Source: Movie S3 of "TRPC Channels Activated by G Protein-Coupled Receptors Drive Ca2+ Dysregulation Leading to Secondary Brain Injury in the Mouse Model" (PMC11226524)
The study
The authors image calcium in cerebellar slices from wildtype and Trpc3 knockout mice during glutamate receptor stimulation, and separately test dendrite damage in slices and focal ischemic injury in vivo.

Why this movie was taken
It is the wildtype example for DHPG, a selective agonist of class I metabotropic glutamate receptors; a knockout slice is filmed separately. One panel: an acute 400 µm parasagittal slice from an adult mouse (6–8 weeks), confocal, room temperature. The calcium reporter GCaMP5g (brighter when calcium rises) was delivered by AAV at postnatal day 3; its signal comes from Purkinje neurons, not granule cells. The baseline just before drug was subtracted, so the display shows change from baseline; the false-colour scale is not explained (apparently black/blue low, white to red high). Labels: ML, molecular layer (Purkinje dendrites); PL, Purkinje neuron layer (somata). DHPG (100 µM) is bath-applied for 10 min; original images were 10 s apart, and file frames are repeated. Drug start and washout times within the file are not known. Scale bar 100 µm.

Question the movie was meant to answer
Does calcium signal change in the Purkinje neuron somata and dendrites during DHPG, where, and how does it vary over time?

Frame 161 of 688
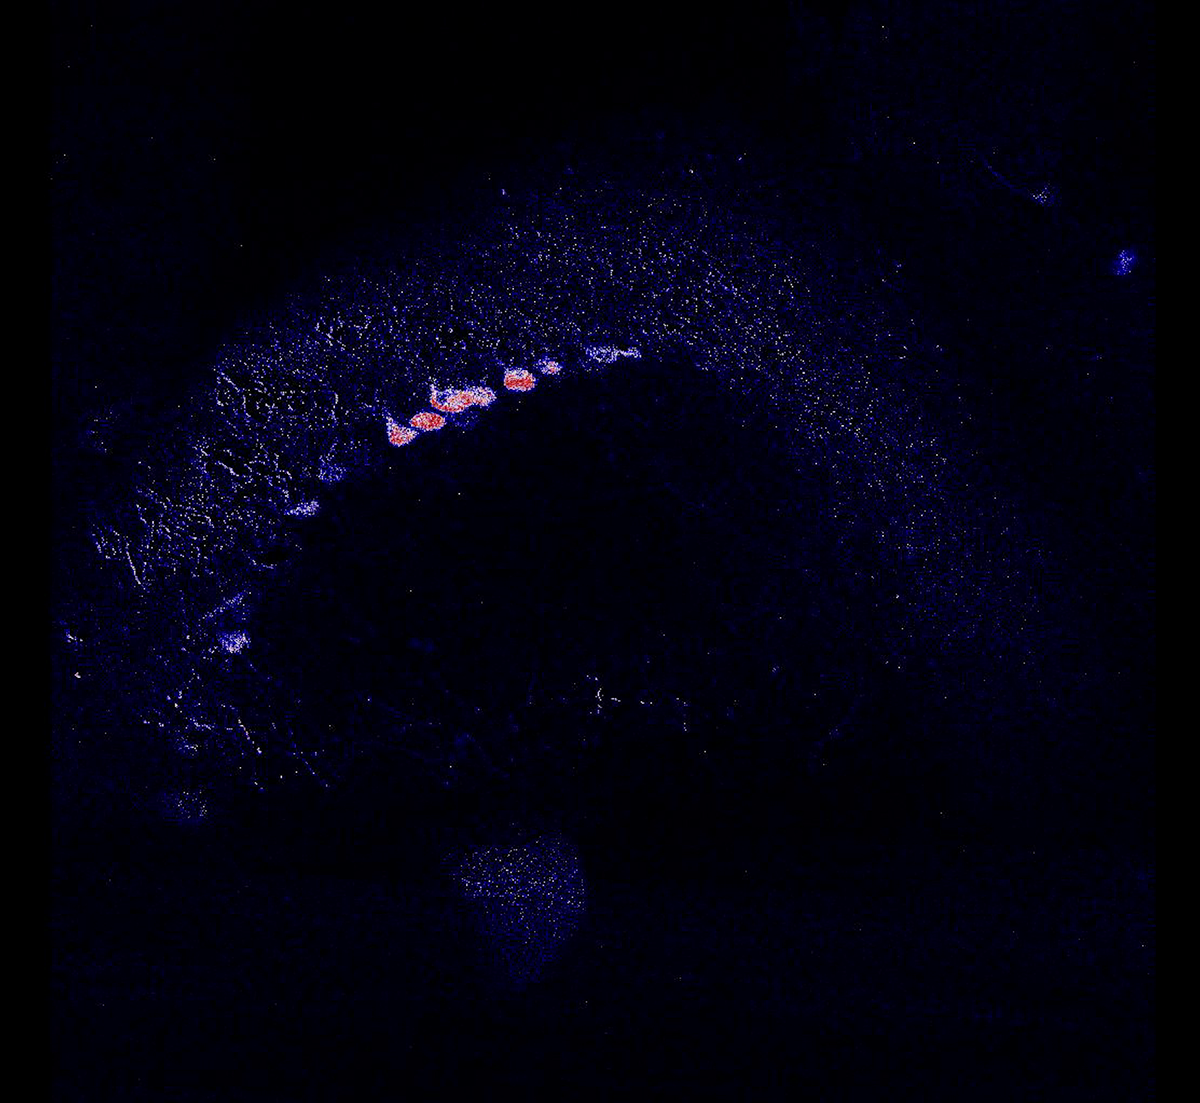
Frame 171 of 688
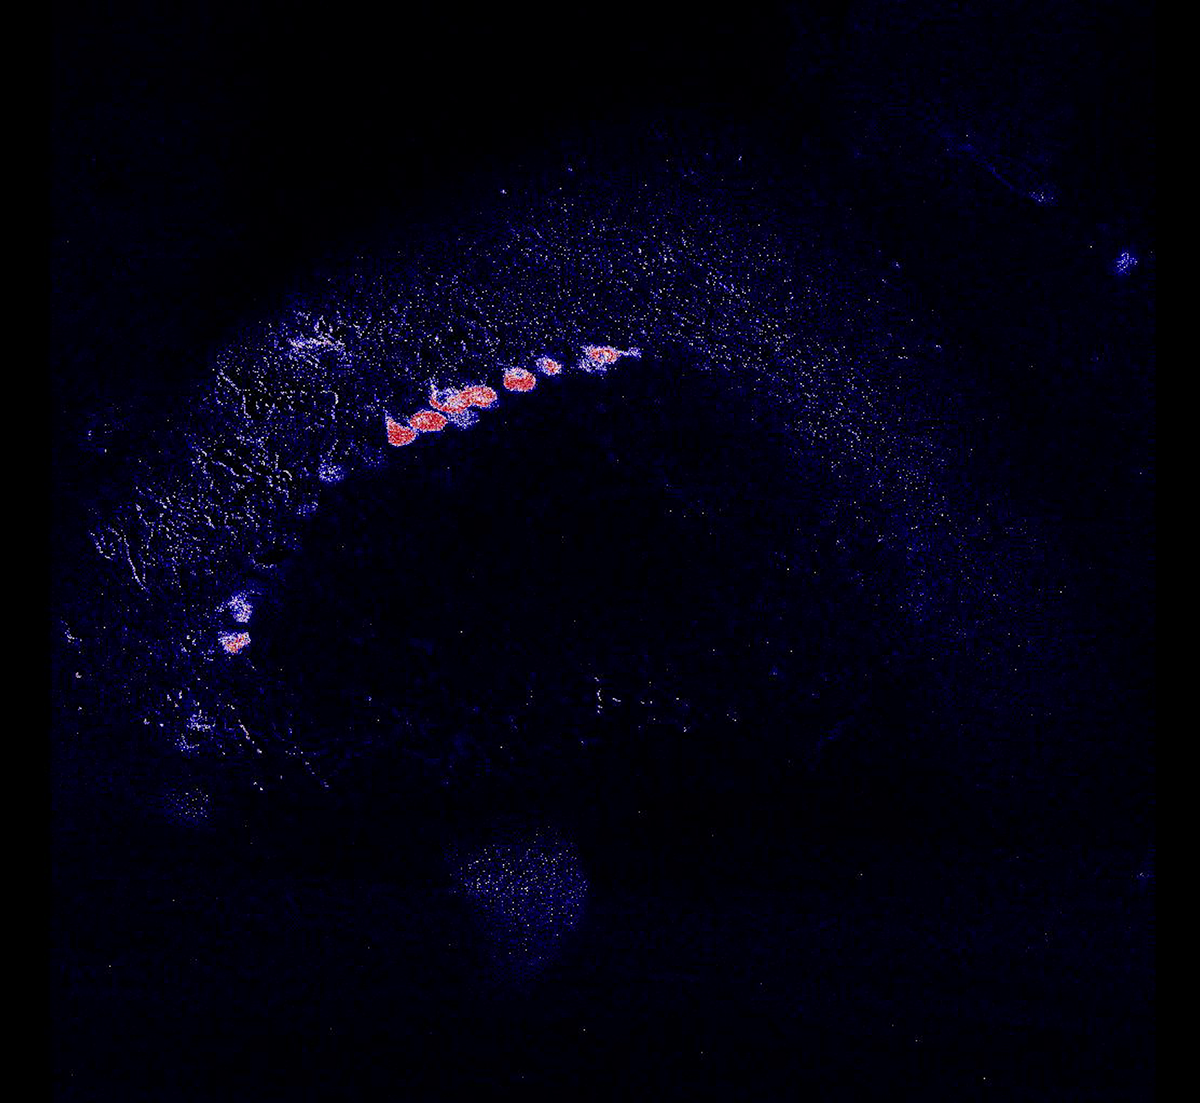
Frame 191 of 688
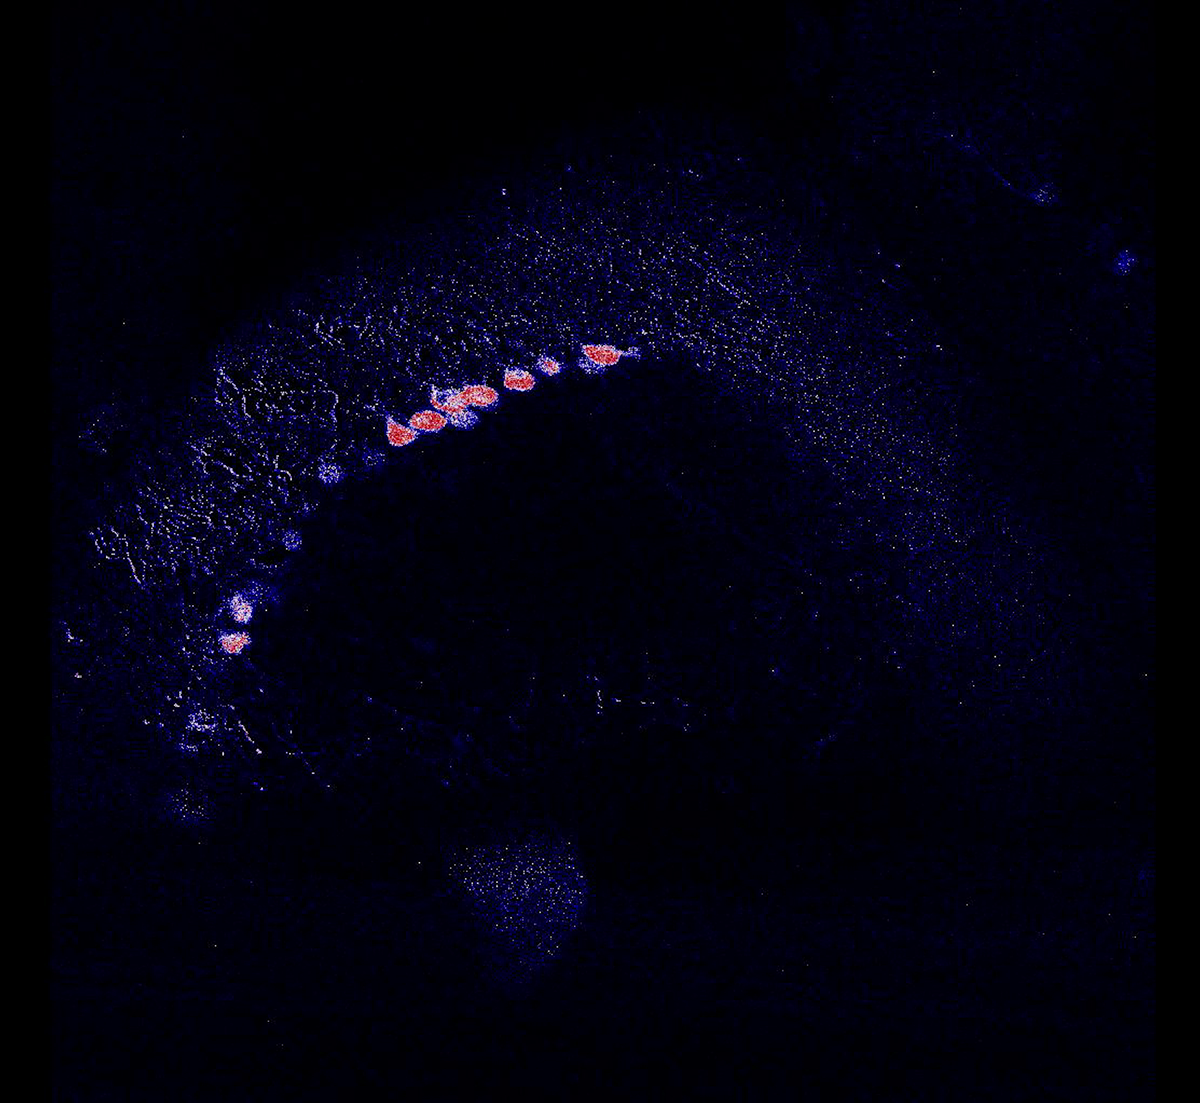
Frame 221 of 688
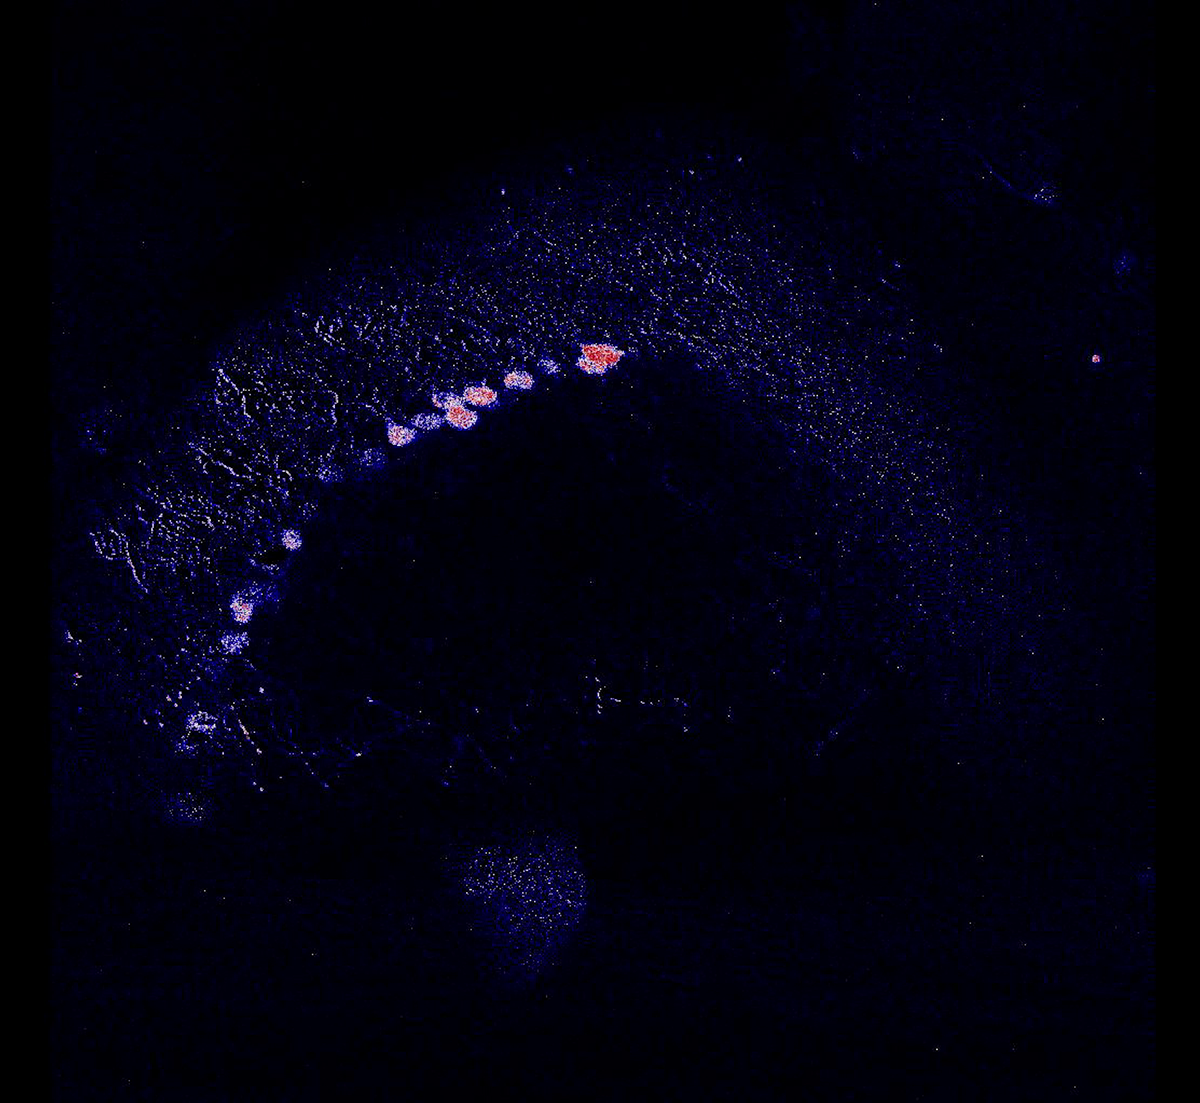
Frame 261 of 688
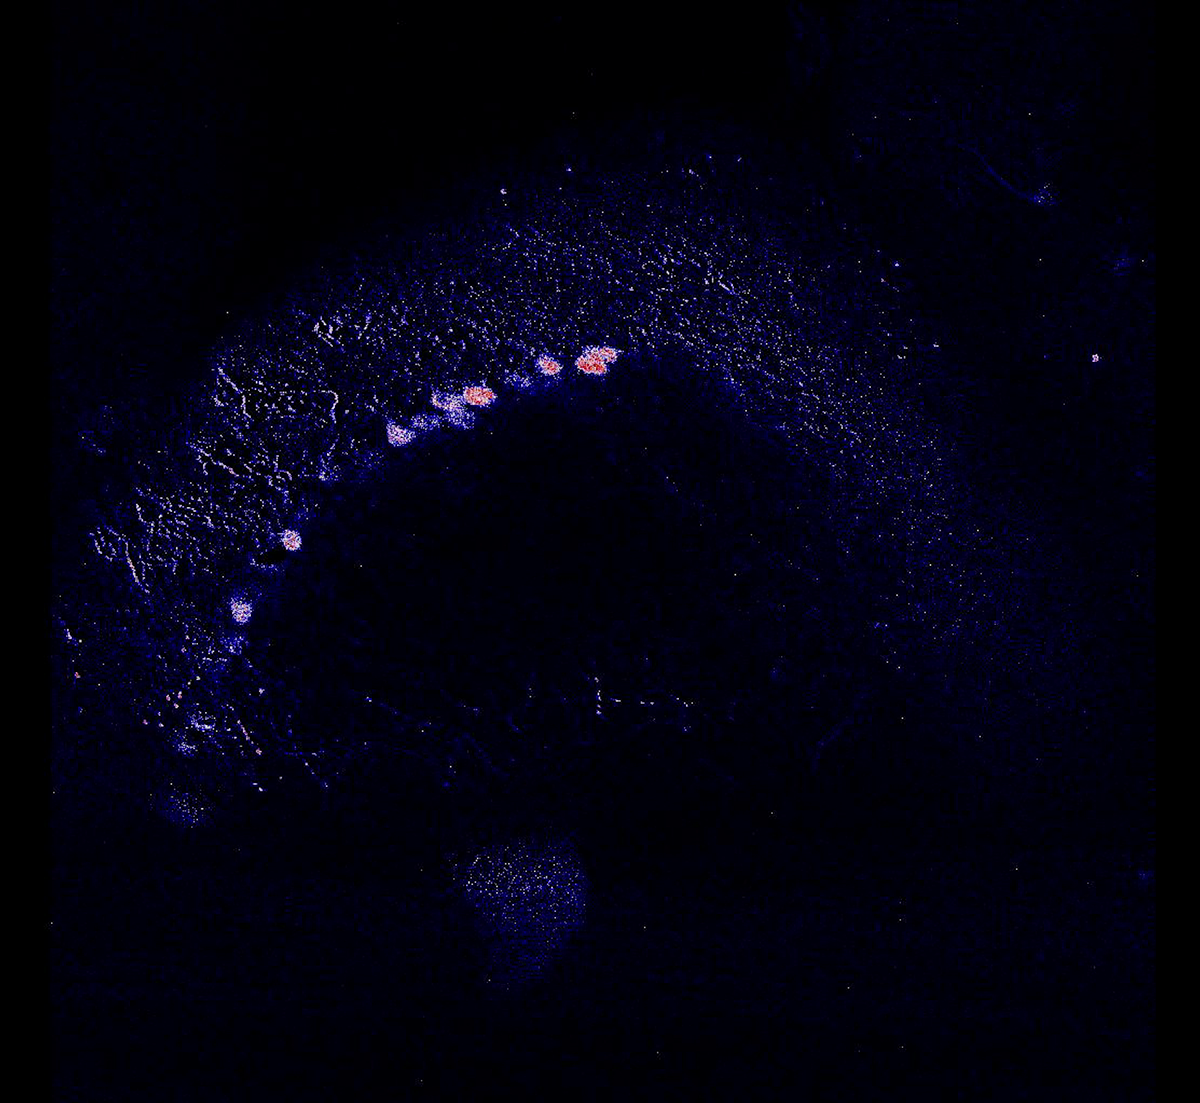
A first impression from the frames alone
One Purkinje cell seems to shift its calcium rise from soma to proximal dendrite over about five minutes. Seen: this soma belongs to the first wave (about 171–311) while no matching dendritic rise is visible. From about 441 the branched patch turns strong, falls, recovers and falls again until the end, while the soma stays modest. By 506–603 a process visibly joins patch and soma. Established: mGluR1, IP3 receptors and TRPC3 are present in Purkinje dendrites, and soma and dendrite can handle calcium differently. Inference: the cell may leave its somatic phase, perhaps as firing changes, and enter local dendritic entry or release that outlasts somatic damping. The waxing and waning against fixed neighbouring outlines makes tissue shift an unlikely full cause. It is a single cell, and spontaneous activity is possible.

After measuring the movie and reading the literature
Late dendrite-like calcium flare, assigned to wrong cell
In one slice, one small branched patch did switch on, off and on again about five minutes after the nerve cell bodies first lit up, but it connects to a different, pear-shaped neighbour and not to the cell body the first reader named, so a calcium shift from soma to dendrite in one cell is not shown.

No structural channel, vehicle recording or blocker exists for this slice, so which cell owns the patch, whether DHPG causes the event, and by what mechanism are untested. What follows concerns one patch in one slice.

A branched spot in the inner molecular layer does what the first reader saw. It stays dark through the first somatic wave, switches on at frame 441, nearly vanishes by 461, returns by 491 and declines later. On a 0-1 colour scale it averages 0.07 from 165 to 425, jumps to 0.42, drops to 0.16 and holds near 0.40. It starts about 4.7 min after the somata. A search of the whole field for places silent early and stepping up late found only this one. Drift is smooth and fixed neighbours show no step, so movement is not the full cause.

The cell assignment is wrong. The lower soma peaks, decays and ignores the patch. The thin process goes to the upper body, made of a round soma, which also ignores the patch (correlation 0.03), and a pear-shaped profile across its top. The process follows the patch throughout. The pear follows it during the single clear on-off event (0.89), but not significantly afterwards (0.27).

Movie S1, the same slice under glutamate, gives an independent view. The same outline lights at frames 120-130 (match 0.78 and 0.74; elsewhere at most 0.56 and 0.47) and forks from the tapering end of the pear. The round soma follows at 150, the lower soma at about 170-180. The three are separate units. Against a simple branch, the patch dims at 140 while the pear stays bright.

A shift from soma to dendrite is therefore not supported: the named soma has no link, and the better candidate's soma rose with the patch in the one event that can be read. The likeliest reading, about 55%, is a proximal branch of the pear-shaped Purkinje cell recruited late. An adjoining interneuron or glial cell, about 33%, is a serious alternative.

The late timing repeated in none of three other movies; the late units viewed there were mostly compact somata or diffuse patches. The paper reports early somatic peaks and sustained dendritic loading, but measures only somata and the whole field and does not show this event. DHPG is known to raise Purkinje dendritic calcium slowly, so this is at most one new example of a known kind, and spontaneous activity remains possible.

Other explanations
1. Separate small cell (molecular-layer interneuron or glia) touching the pear cell, about 33%. For: compact, star-like, about 30 µm, branches in several directions; broad CAG promoter; pear and patch dissociate after 485 and at S1 140; interneurons have mGluR1 calcium rises. Against: continuous fork from the pear in S1; shared on-off event; no distinct cell body.
2. Shift within the lower soma's cell, as proposed, about 2%. Against: no joining process, no co-variation, separate S1 onset.
3. Shift within the round upper soma's cell, about 5%. For: it overlaps the pear, so ownership of the process by eye is imperfect. Against: correlation 0.03, 0.07, -0.05 in three windows.
4. Focus or lateral movement as full cause, about 3%. Against: on-off-on in 10-30 s, static neighbours, smooth drift. Drift may sharpen process and pear late on, so their end-of-movie rise is not safe evidence.
5. Spontaneous activity unrelated to DHPG: compatible with all the above and not excluded. Only about 7 quiet images precede the response, there is no vehicle movie, and the same slice also received 4 mM glutamate (the Fig 2 legend implies first).

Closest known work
Nearest opened: PMC4183427 (DHPG passages read). DHPG slowly raises basal dendritic calcium in Purkinje cells and potentiates climbing-fibre transients within tens of seconds; the abstract adds that mGluR1 plus depolarization unlocks P/Q spikes. Same: slow dendritic mGluR1 effect. Differs: evoked transients in dye-filled cells; the passages read show no minutes-late flare. Left as new: one example of a delayed, on-off-on branched patch, with uncertain owner.
PMC11226524 (source, opened): same slice; early soma peak, sustained dendrites; event not described.
PMC7220378 (opened, passages): mGluR1 calcium rises in molecular-layer interneurons; its reference list names Collin et al. 2009 on mGluR-induced bursts and calcium oscillations in interneurons (not opened). If rival 1 is right, this is the closer kin.
PMC4152260, PMC8899209, PMC6116156: abstracts only. Eight of ten searches used.

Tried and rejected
Lower soma as parent: rejected. Movement step at 441: none. Field-wide late event: none. Process and cap masks were partly drawn from the late event (circular); pear and round masks were redrawn from the first wave and retested with the first event left out, which removed significance for the pear but not the process. My earlier claim that the pear rises and falls with the patch throughout is withdrawn. The out-of-focus blur beside the pear moves oppositely or not at all (-0.71 in 395-475, -0.21 overall), so it is not the parent. A wide free-shift search for S1 130 gave a spurious optimum; the star-only window recovered the landmark shift. The colour-bar crop missed the bar.

